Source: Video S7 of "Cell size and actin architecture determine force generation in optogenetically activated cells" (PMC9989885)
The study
The authors use blue light to switch on the contraction regulator RhoA in NIH 3T3 fibroblasts (stable CIBN-GFP-CAAX and CRY2-based optoGEF-RhoA). Cells sit on fibronectin micropatterns on soft polyacrylamide gels; forces are measured and modelled.

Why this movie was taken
It is the live actin recording for the "hazard" (wheel) micropattern, three T-shaped fibronectin branches from a centre, compared with a disc. Single panel, one cell, confocal. Live actin was labelled with SiR-actin (100 nM, with verapamil); the blue colour scale should be actin intensity, brighter meaning more signal. The pattern itself is not shown. Single-pulse experiments used 100 ms of 460 nm light; the pulse time in this movie is not given or marked. 63 frames; printed clock 00:00 to 10:20 "hs", evenly spaced about 10 min if hours and minutes, or 10 s if really minutes and seconds (the paper does not say). Printed scale bar 10 µm.

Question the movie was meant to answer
Does the organization of the actin cytoskeleton change or stay the same during the recording, and if it changes, how and where?

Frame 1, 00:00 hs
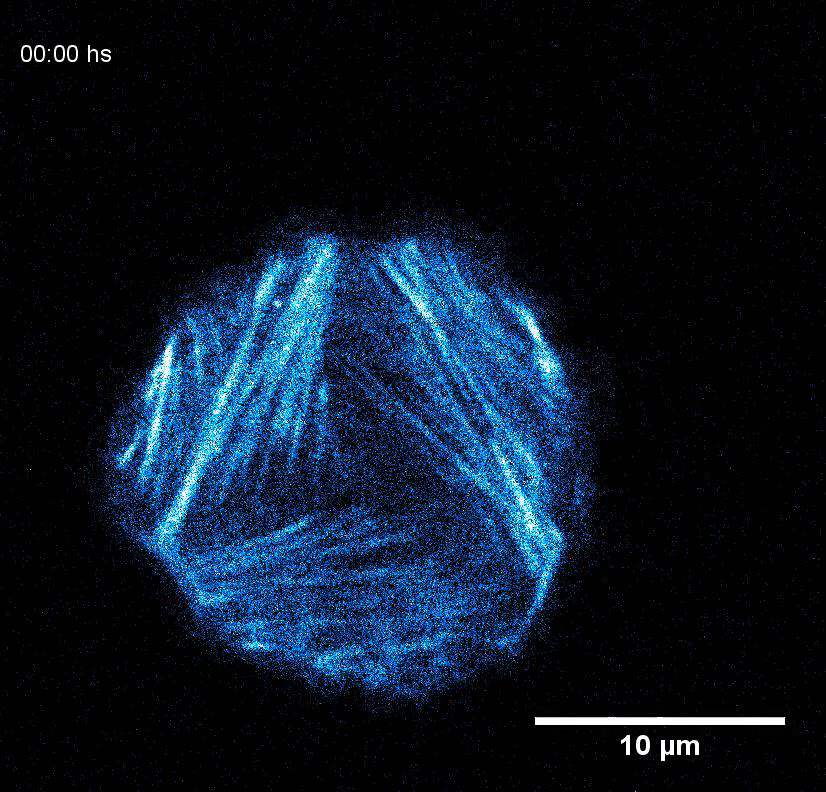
This fibroblast is held on a fibronectin wheel, where integrin adhesions on the branches anchor actin stress fibres, bundles that myosin II keeps under tension against the soft gel. Blue light should bring CRY2-optoGEF to CIBN at the plasma membrane and switch on RhoA. RhoA in turn raises myosin activity through ROCK and promotes actin assembly through formins. The test is whether this extra contraction simply loads the existing fibres or rebuilds the network. SiR-actin reports filamentous actin, and its far-red excitation should not itself trigger CRY2.

At the start the cell is spread about 20 µm wide and already has a polarized, three-sided architecture. Three families of fibres form a rough triangle: thick, bright bundles along two sides and thinner, fainter, more diffuse ones along the third. They converge near three corners, which are probably the outer ends of the branches, so the fibres likely bridge the non-adhesive gaps between them. Short, bright bundles at the two flanks probably reinforce the cell edge. The centre has little fibrous actin, perhaps because the nucleus lies above it. The bundles suggest resting tension before any identifiable pulse, but actin intensity does not measure force, and the unequal sides give a baseline for judging later change.

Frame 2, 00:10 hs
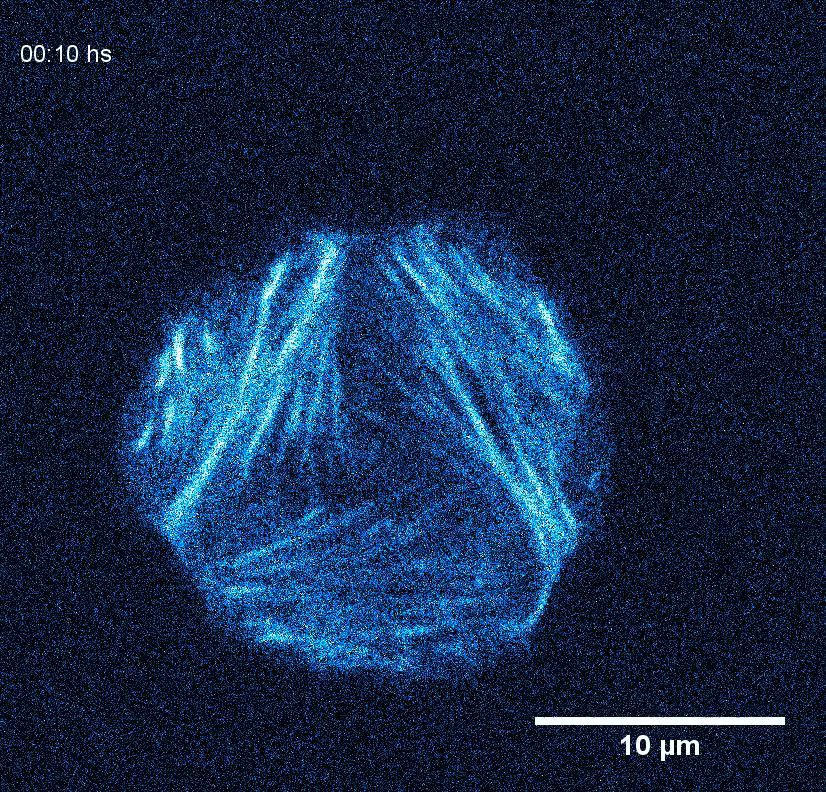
The fibroblast is remodelling individual stress fibres while keeping its three-sided architecture. Along one bright side, the broad bundle near the top corner now contains a more distinct, narrow fibre. Along the other, the strands are spaced differently, with a clearer gap between two of them, and the thin inner strands have faded. The long bundle at one flank now looks like several shorter segments. Even so, all three families still converge near the same corners, and the third side stays weakest.

This fits fibres merging, splitting and turning over between lasting adhesions that fix where the network is anchored, though a small focus change could also alter which strands appear. That much rearrangement in one step suits 10 minutes better than 10 seconds. The cell's slight displacement is probably drift, and because the background rose too, brightness cannot show actin gain or loss. Nothing here points to a RhoA-driven reorganization; ordinary turnover is enough.

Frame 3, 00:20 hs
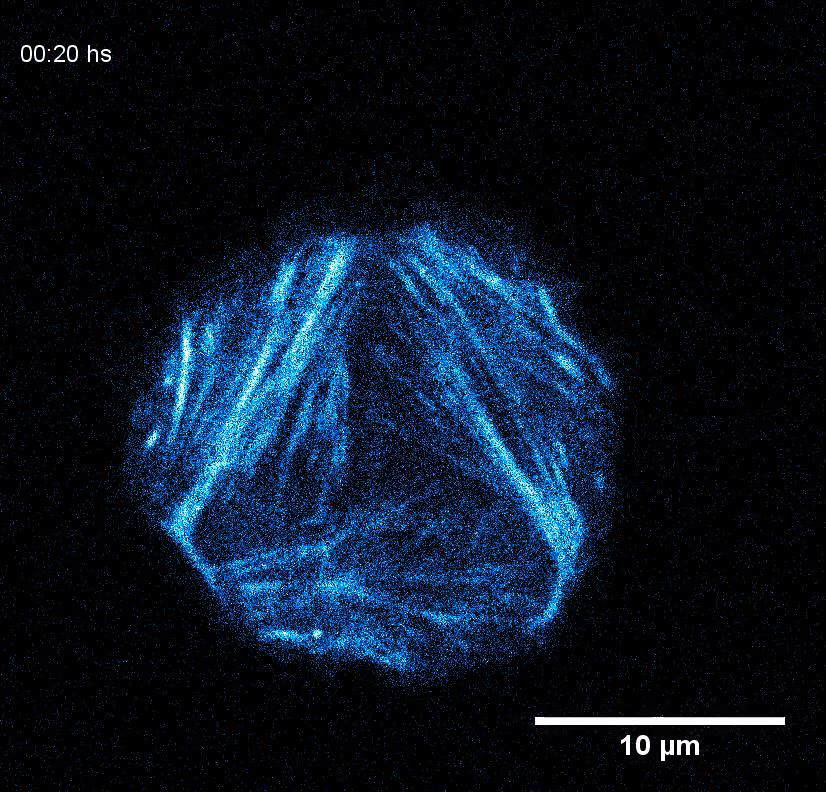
The fibroblast keeps turning over individual fibres within the same three-sided framework. On the long side that showed a clear gap between two strands, one broad bundle now runs into the lower corner, which fits lateral merging, though the outer strand may simply have disassembled. On the opposite side, the main bundles still share their lower anchor. One of its thin inner strands now reaches toward the weak third family, where a fibre bends near the meeting point. That bend may mean the two families are crosslinked and pull on each other, but overlap at different depths could look the same.

A thin edge bundle still joins one lower corner to the third family, as it has since the start. It is probably a contractile arc between adhesions, and it has outlasted the rearrangement of its neighbours so far. The background has dropped, so the sharper contrast does not show actin gain. The corners hold, and nothing yet separates a RhoA response from ordinary turnover.

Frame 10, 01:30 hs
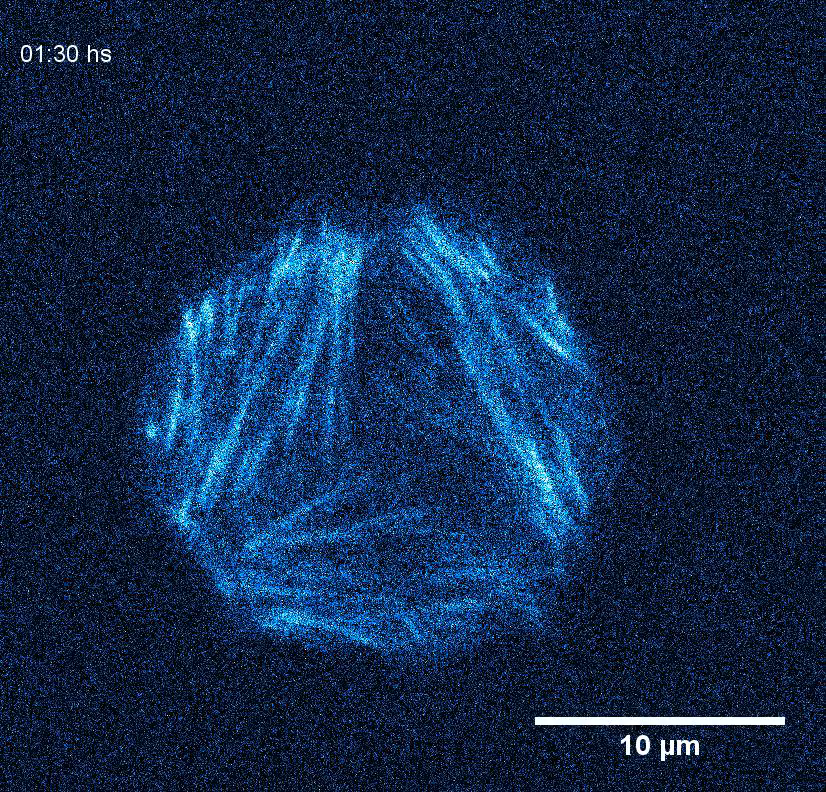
The fibroblast is redistributing actin within each fibre family while keeping the three-sided network. The clearest lasting change is on the side opposite the bundle that merged at 00:20: its thick bundle has loosened into a fan of thinner, separate strands, still gathered near the top corner but spread apart toward the lower one. This probably reflects bundles splitting, with some strands renewed. The opposite family, where strands had merged, splayed from about 00:40 and then regrouped into a compact bundle, so its bundling is reversible.

The weak third family has become more ordered: short, crossing pieces, most disordered at 00:30, have given way to longer strands running between the lower corners, with a few fanning inward from one of them. The bend seen at 00:20 did not last, so any crosslink there was brief or only overlap. The edge arc beside the opposite lower corner has faded, though higher background now hides faint actin.

Lasting adhesions probably preserve the layout while fibres exchange. The changes are gradual and differ between sides, with no synchronous step that would mark a RhoA pulse.

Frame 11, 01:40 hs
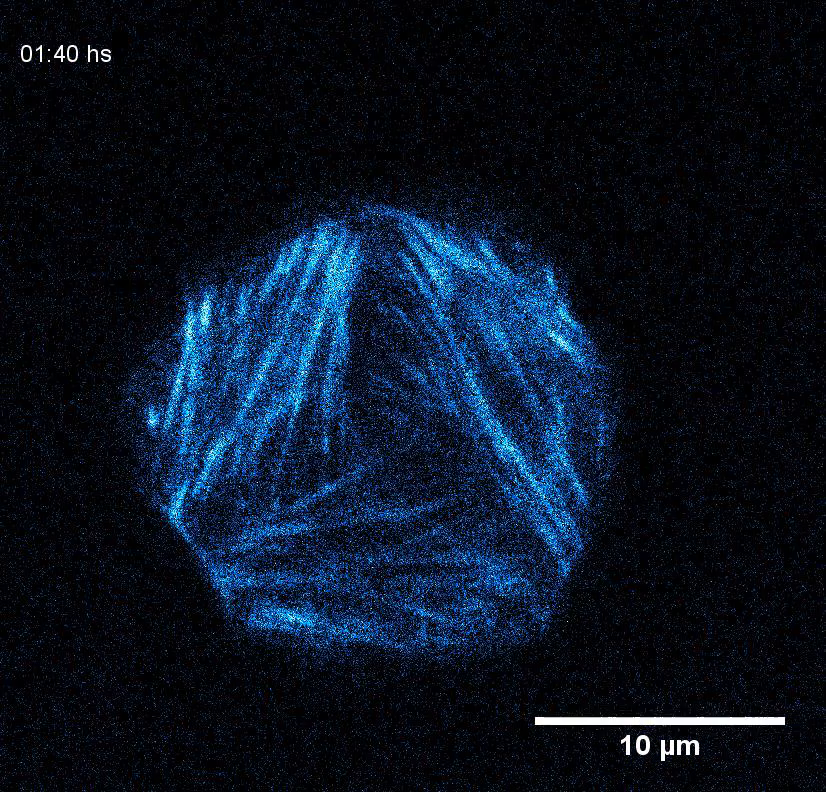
The fibroblast keeps exchanging fibres within the same three-sided network, and the main change is in the family that had regrouped into a compact bundle. That bundle is now straighter and slimmer through its middle. It separates into several strands toward the top corner, and its lower end divides into parallel strands, so the regrouping was short-lived. Probably myosin tension keeps the load-bearing strand straight while neighbouring strands detach or re-form, though a small focus shift could contribute.

The fan on the opposite side persists, so its loosening has lasted, and its strands still gather near the top corner. The inward-fanning strands of the third family also remain, while its outer strands toward the far lower corner look more diffuse. A faint arc now closes the edge between the two upper families, and short oblique strands show in the centre. Both may simply have been hidden, since the background fell sharply.

The anchoring corners hold, and no cell-wide reorganization appears.

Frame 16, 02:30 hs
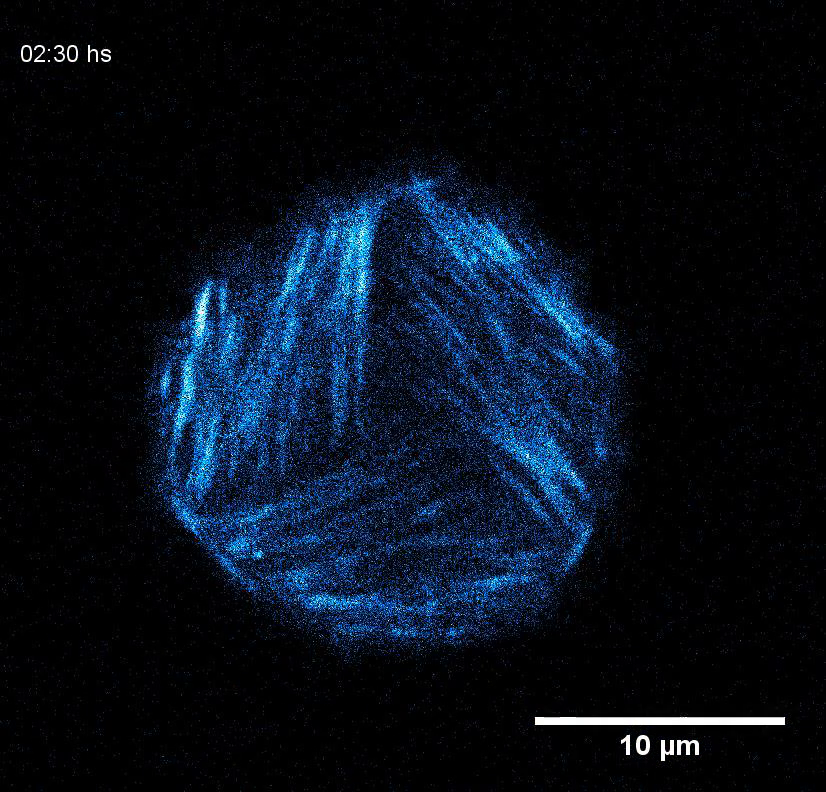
The fibroblast is dismantling a major inner bundle, building up its edge and beginning to turn its fibres, still within the three-sided network. The slim, straight bundle called load-bearing at 01:40 ran unbroken between its corners until about 02:00. It then separated into thin parallel strands over successive frames, and now its middle is faint, with brighter pieces left mainly near the lower corner. Over the same period, the short pieces along the neighbouring flank joined or aligned into a long edge bundle that has persisted since 01:50. Tension may be shifting to this peripheral bundle, but actin signal cannot show that, and some of the inner loss could be focus.

The opposite fan stays splayed, its innermost strands now steeper and concentrated near the top corner. The third family's strands ran nearly parallel around 02:00–02:20 and now fan inward again, so that order is reversible.

Since about 02:00–02:10 all three families have also swung by roughly 5–10° in the same rotational sense, although the corners have not moved. Bundle loss is thus local, but this small, shared tilt suggests some coordination across the cell, perhaps through fibres re-anchoring or through common tension. Its cause, RhoA included, cannot be read from actin alone.

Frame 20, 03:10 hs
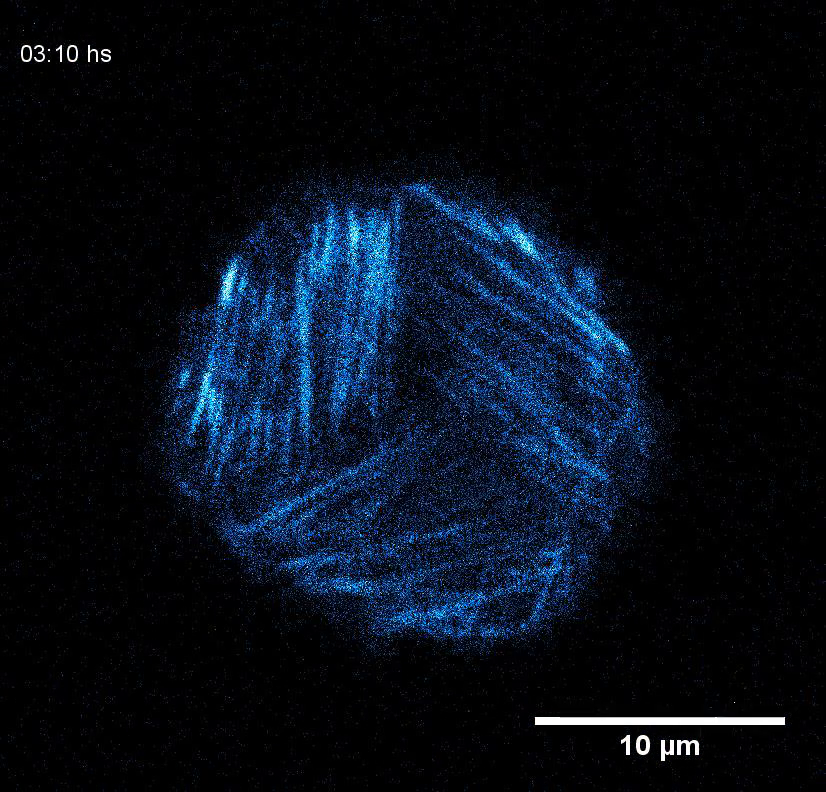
The fibroblast is turning its fibre families and changing two of them from converging bundles into arrays of parallel strands. By 02:50 the fan had swung about 15° and the opposite family about 20° from their directions at 02:00–02:10, in the same rotational sense and over the same few frames. The third family has followed by about 10°, while the corners have stayed in place. The fan, which still leaned toward its lower corner at 02:40, became steeper, more evenly spaced strands by 02:50. Their lower ends now stop in a staggered row near an inner strand of the third family, which sharpens as it runs from that corner toward the cell centre. In the opposite family, the bright remnant near the lower corner persisted until 03:00, then gave way to thin strands spread across that sector.

Strands are thus no longer gathered mainly at the corners. Adhesions are probably distributed along the spokes as well as the tips, letting fibres re-anchor at a new angle inside the same three sectors, though neither pattern nor adhesions are visible.

The edge bundle beside the opposite family persists, while the one outside the fan split into pieces from 03:00. The shared tilt is the nearest thing yet to a cell-wide change. It took about 40 min, without cell shrinkage, so it does not look like a brief contraction.

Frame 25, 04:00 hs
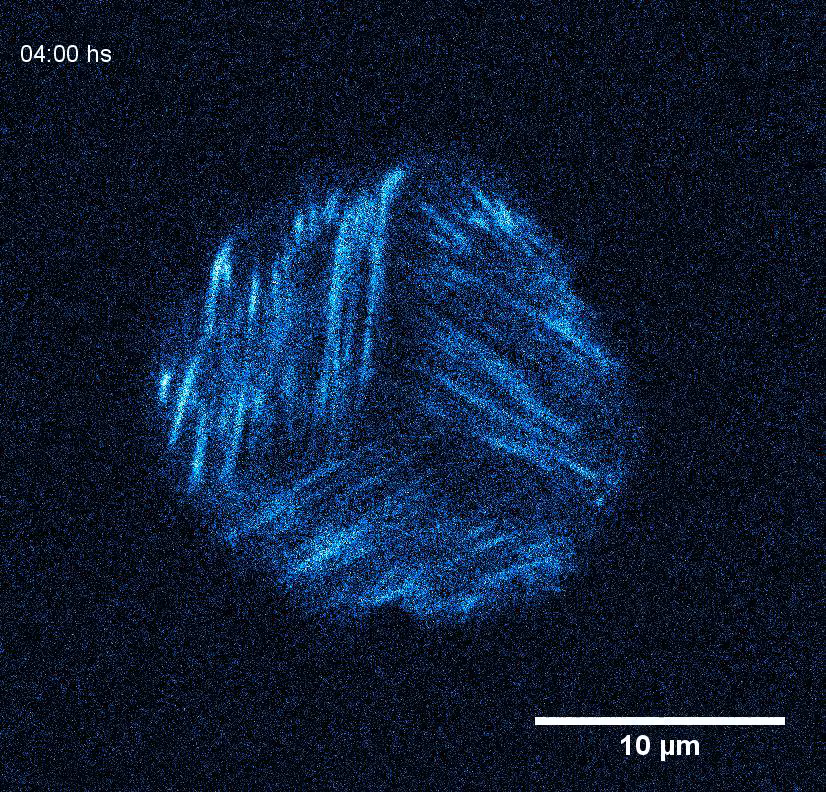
The fibroblast has now arranged all three families as arrays of roughly parallel strands, while the three-sided layout holds. The third family changed most: its crossing outer strands and sharp inner strand gave way by 03:40 to oblique strands sharing one direction, with a bright short bundle among them that has lasted. Its mean direction has swung about 10° further since 03:10, so it has caught up with the tilt the other two families completed by 02:50. It is no longer clearly the weakest side.

In the former fan, the innermost strand has reached the top corner since 03:30, and by 04:00 its neighbours have gathered into a thicker bundle beside it, probably by lateral merging. The opposite family's edge bundle, which had looked stable since 01:50, broke into pieces by 03:30, while its inner strands remain.

Peripheral bundles are therefore no more permanent than inner ones. Each family now lies more nearly along one neighbouring spoke than across the gap. Shared tension and crosslinking probably align strands within each sector, while the adhesive spokes keep the sectors apart. Raised background at 04:00 prevents judging total actin. The third family's lag of about an hour argues against one abrupt step in all sectors.

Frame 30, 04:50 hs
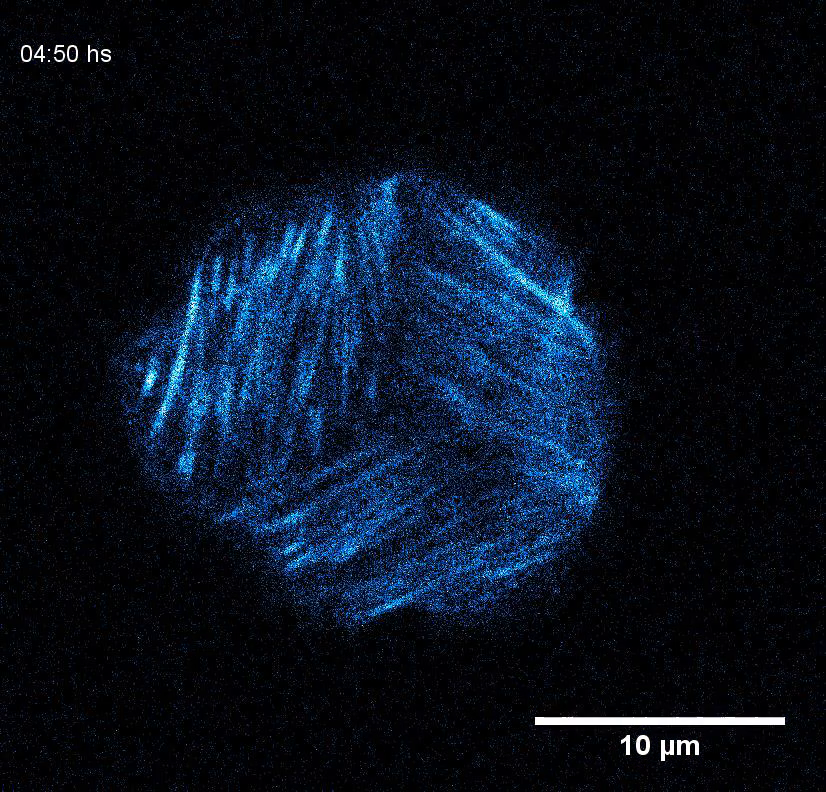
The fibroblast keeps exchanging fibres within its three sectors, and the fan has partly undone its tilt. The fan swung back by 5–10° between 04:00 and 04:30 and has stayed there, while the other two families kept their new directions, so each sector can turn on its own. The thick bundle beside the top corner separated into parallel strands by 04:10. These stayed prominent until 04:40, when the innermost ones became thin, shorter and splayed, so the merging at 04:00 was brief. The third family's bright short bundle lasted until about 04:30, then gave way to finer strands at the same slant.

The opposite family shifts actin outward again: its long inner strands, distinct at 04:20–04:30, are now diffuse, while pieces along its flank have become one straight edge bundle. A strand curving from the top corner at 04:40 vanished by 04:50, perhaps because it lost an attachment or was released from tension.

Faint actin extends beyond the fan's outer bundle from 04:30, probably a small protrusion. The third family's free edge has instead held an inward notch about 1 µm deep since about 04:00, midway between two corners, where adhesion is probably lacking. Protrusion and retraction thus occur together, which argues against a uniform contraction of the whole cell.

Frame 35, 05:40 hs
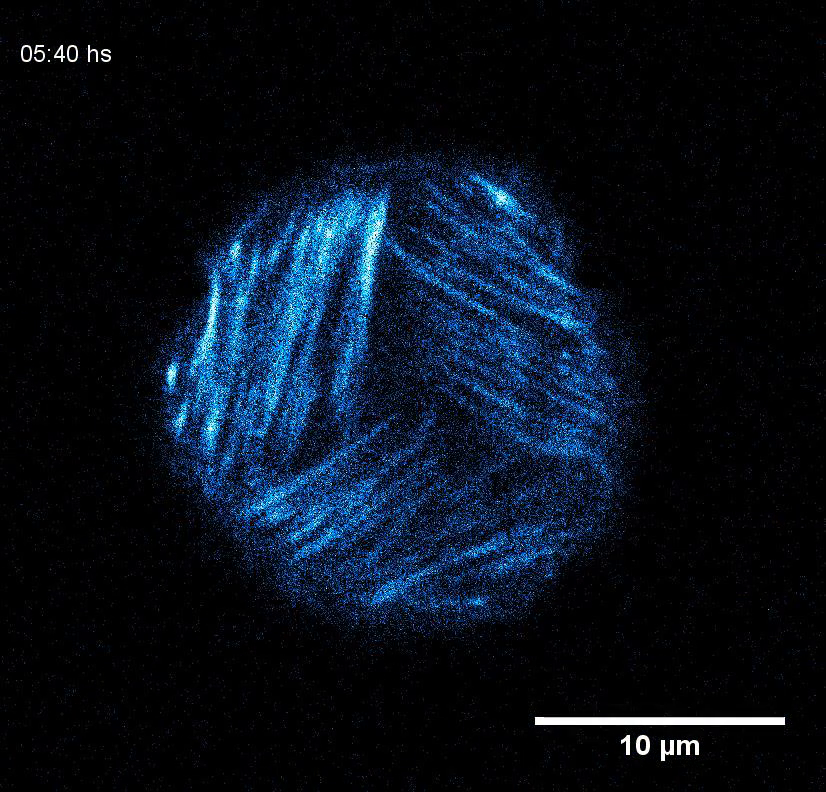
The fibroblast is rebuilding a thick bundle at the inner border of the fan, where the one seen at 04:00 had dispersed. The last splayed inner strand faded after 05:00. By 05:20 a broad, diffuse band lay along this border, and by 05:40 it had condensed into a straight, bright bundle reaching the top corner, with a clear gap beside it. Such stepwise compaction suggests myosin and crosslinkers gathering new or neighbouring strands. Its return to the same place suggests that the adhesive spoke there, though unseen, keeps favouring bundle formation.

The opposite family shifted inward again: its edge bundle broke up from about 05:20, while long inner strands sharpened, one curving from near the rebuilt bundle. Between these neighbouring families, a looped bundle rounded the lower corner from 05:00 to 05:30, probably a transient edge arc, and has now faded.

The faint protrusion beyond the fan has receded, but its short bright pieces remain. The three orientations persist, and the fan's gradual change alone does not identify a RhoA pulse.

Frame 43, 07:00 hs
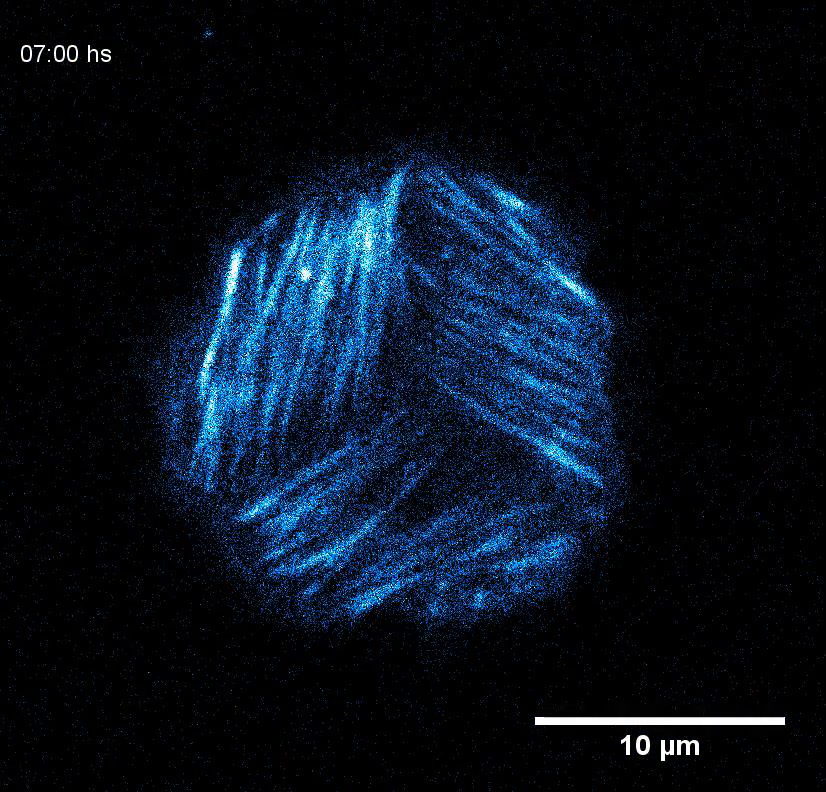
The fibroblast has built a second inner-border bundle, in the opposite family, while the fan keeps its own. The fan bundle rebuilt at 05:40 kept its gap only until about 05:50. By 06:10 it had become several closely spaced strands, which by 07:00 thicken near the top corner and thin toward the centre, but they remain the strongest border actin in the cell. In the opposite family, strands near its lower corner sharpened from 06:20 and formed a straight, bright inner-border bundle by 06:40, still present now. Bundling at a sector border is thus not peculiar to the fan, suggesting each spoke can anchor a bundle for a time.

The third family was short and diffuse around 06:10–06:30, then regained longer, sharper strands, one curving toward the centre. The notch in its free edge deepened to about 1.7 µm at 05:50, shallowed by 06:20 and was again more than 1 µm deep from 06:40. It has stayed midway between the two corners, where the edge probably lacks adhesion. Contraction of the arc there likely keeps winning over protrusion.

Faint actin again spread beyond the fan from 06:30. Such local, reversible edge changes, with the sectors kept, still give no clear RhoA step.

